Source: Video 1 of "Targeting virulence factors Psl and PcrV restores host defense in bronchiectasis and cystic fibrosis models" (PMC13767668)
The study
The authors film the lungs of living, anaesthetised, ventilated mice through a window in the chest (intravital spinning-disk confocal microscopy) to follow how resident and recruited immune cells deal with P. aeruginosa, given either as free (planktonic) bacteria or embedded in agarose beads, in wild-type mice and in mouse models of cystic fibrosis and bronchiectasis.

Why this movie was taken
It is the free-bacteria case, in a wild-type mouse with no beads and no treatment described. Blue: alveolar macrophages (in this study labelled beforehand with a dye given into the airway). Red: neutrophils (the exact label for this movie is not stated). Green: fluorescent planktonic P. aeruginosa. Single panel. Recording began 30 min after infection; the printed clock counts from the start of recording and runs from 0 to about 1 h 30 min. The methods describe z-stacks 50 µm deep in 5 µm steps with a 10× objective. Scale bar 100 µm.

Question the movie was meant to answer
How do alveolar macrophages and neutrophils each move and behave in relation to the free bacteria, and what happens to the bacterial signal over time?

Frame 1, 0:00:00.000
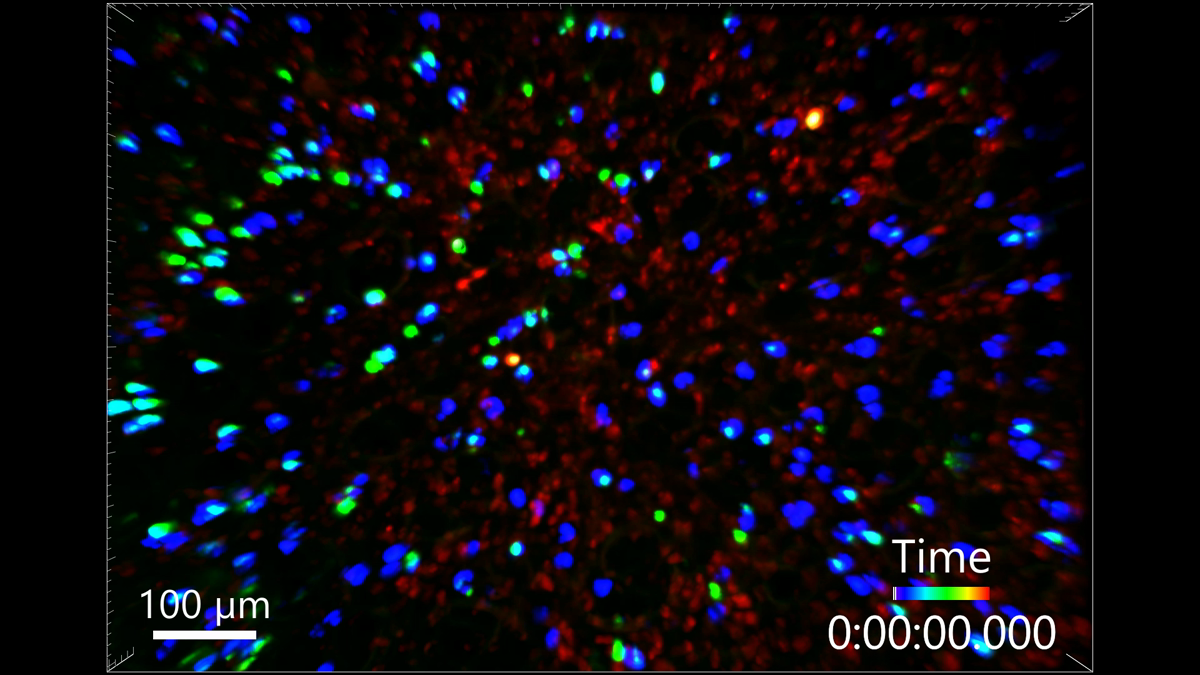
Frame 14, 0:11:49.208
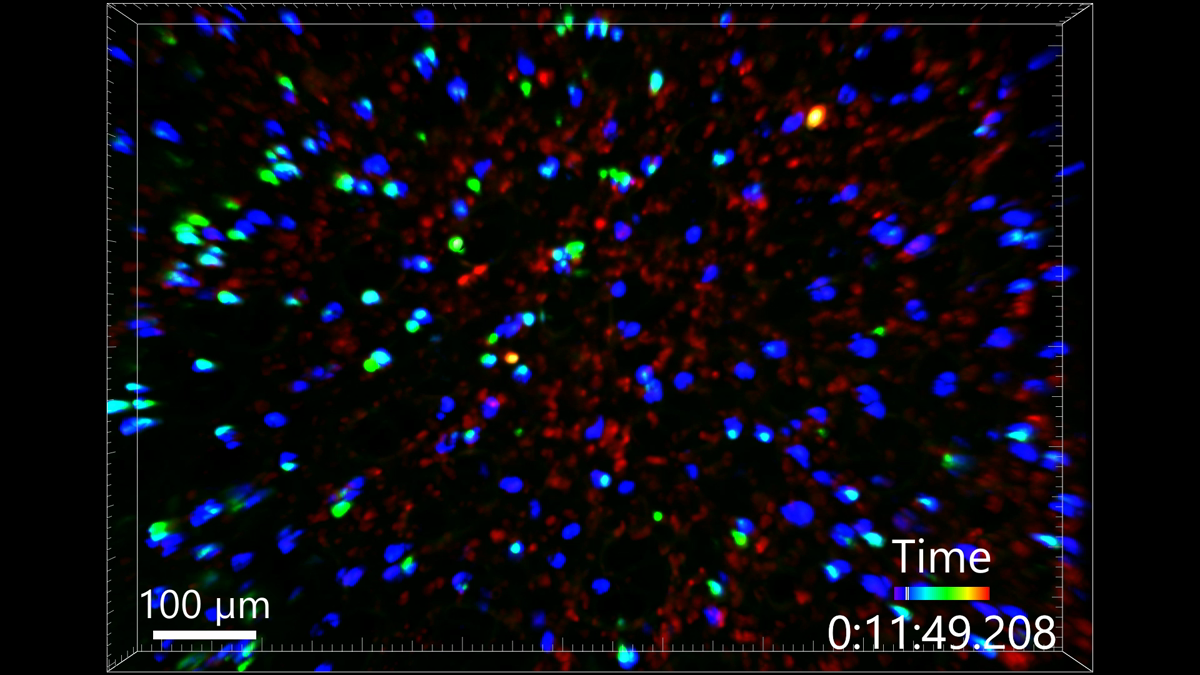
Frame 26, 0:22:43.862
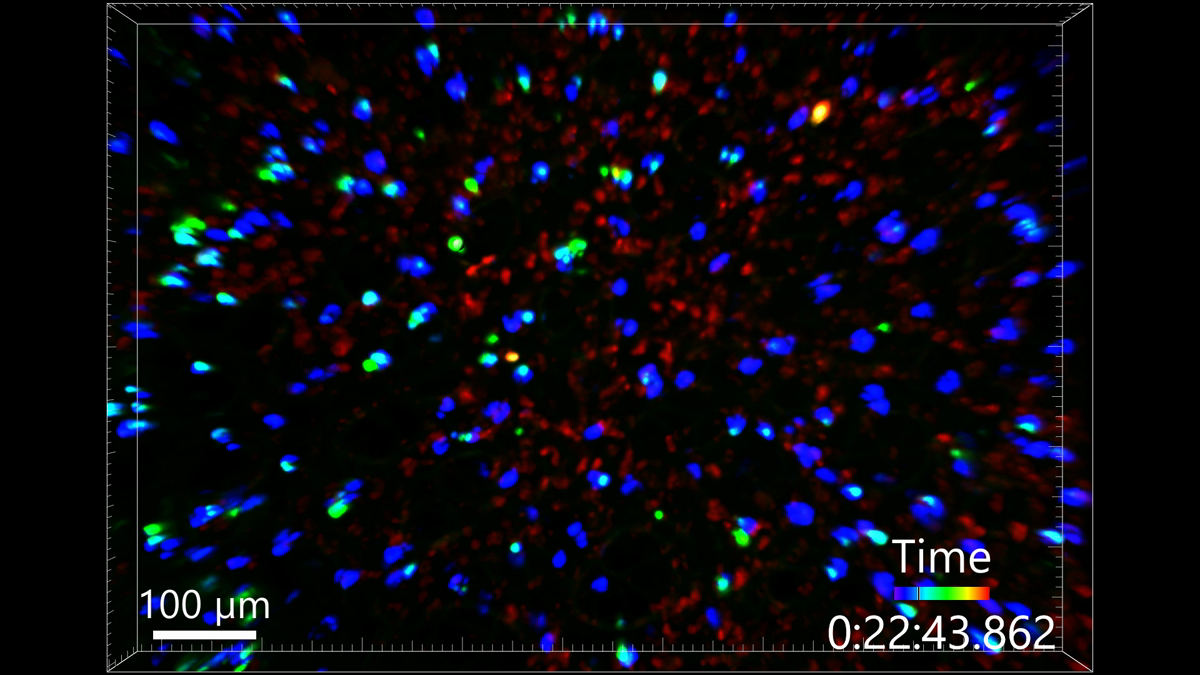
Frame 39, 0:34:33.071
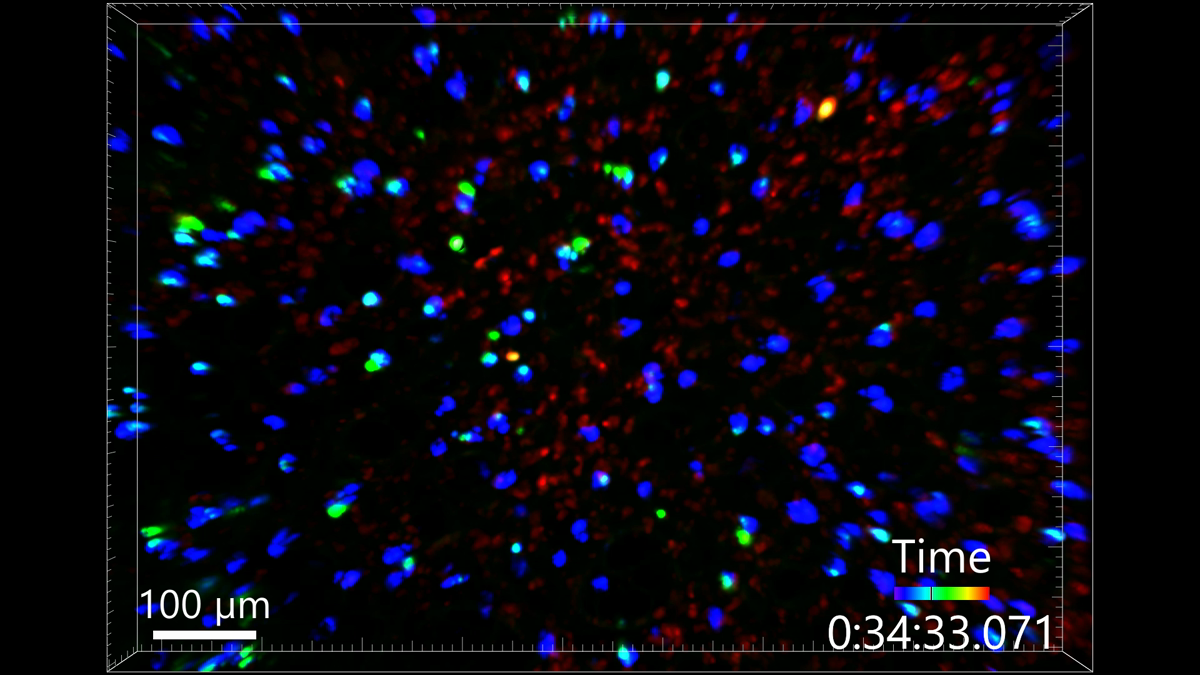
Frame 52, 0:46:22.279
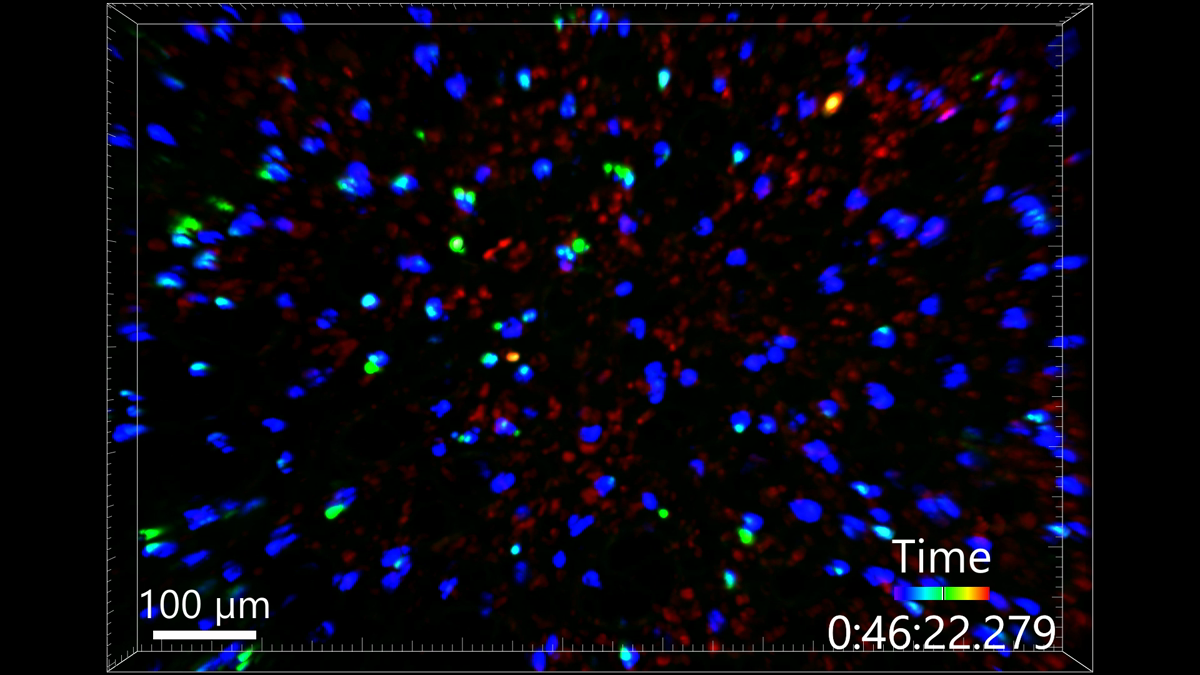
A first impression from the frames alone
One patch stays bright for half an hour outside a macrophage, then fades after contact. Seen: the patch lies next to a macrophage, free of its dye and about equally bright, from frame 1 to about frame 32-34. The cell reaches it, and from frame 37 the patch becomes a cap over the cell edge. The cap then dims stepwise, is weak by about frame 83-91 and almost absent by frames 97-100. The macrophage keeps its dye and position. Inference: the same object gives before and after readings under the same light, so steady bleaching alone predicts the wrong timing. The delay fits phagosome acidification or digestion over tens of minutes. Clipping of bright pixels could hide earlier fading, and some of the signal could move in depth.

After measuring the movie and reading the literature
Bacterial clumps fade after macrophages swallow them
In one living mouse lung, a clump of glowing Pseudomonas stayed equally bright for 31 minutes beside a macrophage, then lost almost all its glow in the hour after the macrophage took it in; 8 of 9 followed clumps faded faster after uptake, while 5 of 6 clumps left outside kept most of their glow.

The decisive tests cannot be run: the movie has no depth slices, pH sensor, viability label or second bacterial label. It can show when signal is lost, not why. It is one mouse.

The noted patch is real. For 31 minutes it sits beside a macrophage, free of its dye, with integrated green 15,010 at the start and 15,245 before uptake. The core is clipped, but the unclipped rim is equally flat. At frames 31-34 the macrophage extends a lobe; by frames 37-39 its dye fully overlaps the patch. The patch is still near full brightness then, so dye does not simply mask it. It falls to about 65% by frames 60-70, 29% by 80-90 and 4% at the end, gradually rather than clearly stepwise. The macrophage stays bright and its body does not turn green.

Eight of nine candidate patches faded faster after uptake than before. Four had fully clean tracks and all four agree, from flat or slightly rising to a loss of 2.1-3.0 log units per hour. The ninth, a merging track, went the other way. Dropping three doubtful members of the eight leaves five of five, p=0.06, so the paired statistics lean on imperfect tracks.

The clock-matched comparison is stronger. With duplicates removed, objects outside dye changed little in all six windows, while those inside lost 1.0-2.0 log units per hour. Five of six always-free patches kept 68-96%; the sixth, faint and probably lost by the tracker, went to zero. Twenty-nine of 37 inside patches ended below 20%, but one kept 81% and one 51%. Two patches lay against macrophages throughout and stayed at 87-89%, so touch alone did not suffice in those two.

Other results limit the claim. Fade time against uptake time had slope 0.54, not 1, so no fixed delay is shown. In Video 2, free objects kept 84% at 90 minutes, but seven inside objects kept 67%, so strong fading did not clearly repeat there.

Constant bleaching is rejected as the main cause for this patch. Digestion, acid quenching, oxidant damage and faster bleaching inside phagosomes remain open, and some free clumps may be unlabelled cells carrying bacteria.

The paper says macrophages took up essentially all bacteria and that most had disappeared within two hours, showing two frames of this movie. It does not separate uptake from later signal loss in the passages read. The nearest paper opened shows GFP loss in neutrophil phagosomes. What is left as new is timing for individual clumps in lung: a new case of a known process.

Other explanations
1. Constant photobleaching. For: red and total green fall. Against: target flat for 31 min; free patches hold at the same clock times. About 3% as sole cause; faster bleaching inside phagosomes not excluded.
2. Clipping hid earlier fading. Against: unclipped rim flat. About 3%.
3. Focus or exit from the stack. For: depth unreadable, single-frame dips. Against: host stays bright and in place; 4 of 4 clean tracks agree. About 4%.
4. Projection overlap without uptake. Against: the cell extends a lobe and holds the patch as a cap for about 55 min. About 4%.
5. Masking or energy transfer by macrophage dye. Against: target is near full brightness when blue overlap is complete at frames 37-39, then declines for an hour. About 3%.
6. Neutrophil contact. For: red cell touches at frames 33-45. Against: no red at the patch through frame 50, signal stays in the blue cell. About 3%.
7. The patch is an unlabelled cell carrying bacteria, later eaten. For: about 10 um. Untested, about 20%; compatible with uptake-linked loss but changes what was eaten.
These overlap and need not sum to one.

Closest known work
Nearest opened: PMC9900177. GFP S. aureus loses fluorescence in neutrophils over time in a ROS-dependent way while a second dye persists, and GFP tracks viable bacteria. Same: GFP loss after uptake. Differs: neutrophils, S. aureus, mostly cell populations, a tested mechanism.
PMC11801703 (opened): P. gingivalis in zebrafish; pHrodo gain with loss of green bacterial signal by 24 h. Differs: species, hours, no before/after trace of a clump.
PMC10943088 (opened): GFP PAO1 in zebrafish; some bacteria persist in macrophages for days. Differs: fixed late times, persistence.
PMC4778410 (abstract only, not opened): S. aureus viability falls soon after macrophage uptake.
The source's own ref. 15, the earlier lung intravital paper, was not found and not read; it may contain similar data.
Left as new: the before/after timing for individual P. aeruginosa clumps in a mouse lung, and touching without fading (2 clumps). The principle is not new.

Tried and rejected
- First guesses at the location (x 950, y 470; x 820, y 430) were other patches.
- Aligning by regression: 60%-fade clock time on uptake time gave r=0.78, slope 0.54, not the 1 expected of pure alignment. This is against a fixed delay; it included track 16 (lag 61 min), and late events had short follow-up.
- Track 16 goes against the pattern; it merges at frame 15 and was excluded from the 8.
- Tracks 37 and 19 have only 14 and 16 min of follow-up; 19 is a chain of touching pieces.
- Track 82, free and fading to zero, is a faint diffuse patch probably lost by the tracker; kept in the 5 of 6 count.
- The first clock-matched test used duplicate tracks; rerun de-duplicated in a check with the same direction.
- 30 of 87 tracks had mixed dye overlap and were not classified.
- Gaussian amplitudes for heavily clipped large objects were unusable.
- Videos 3 and 4 show large beads and changing background.

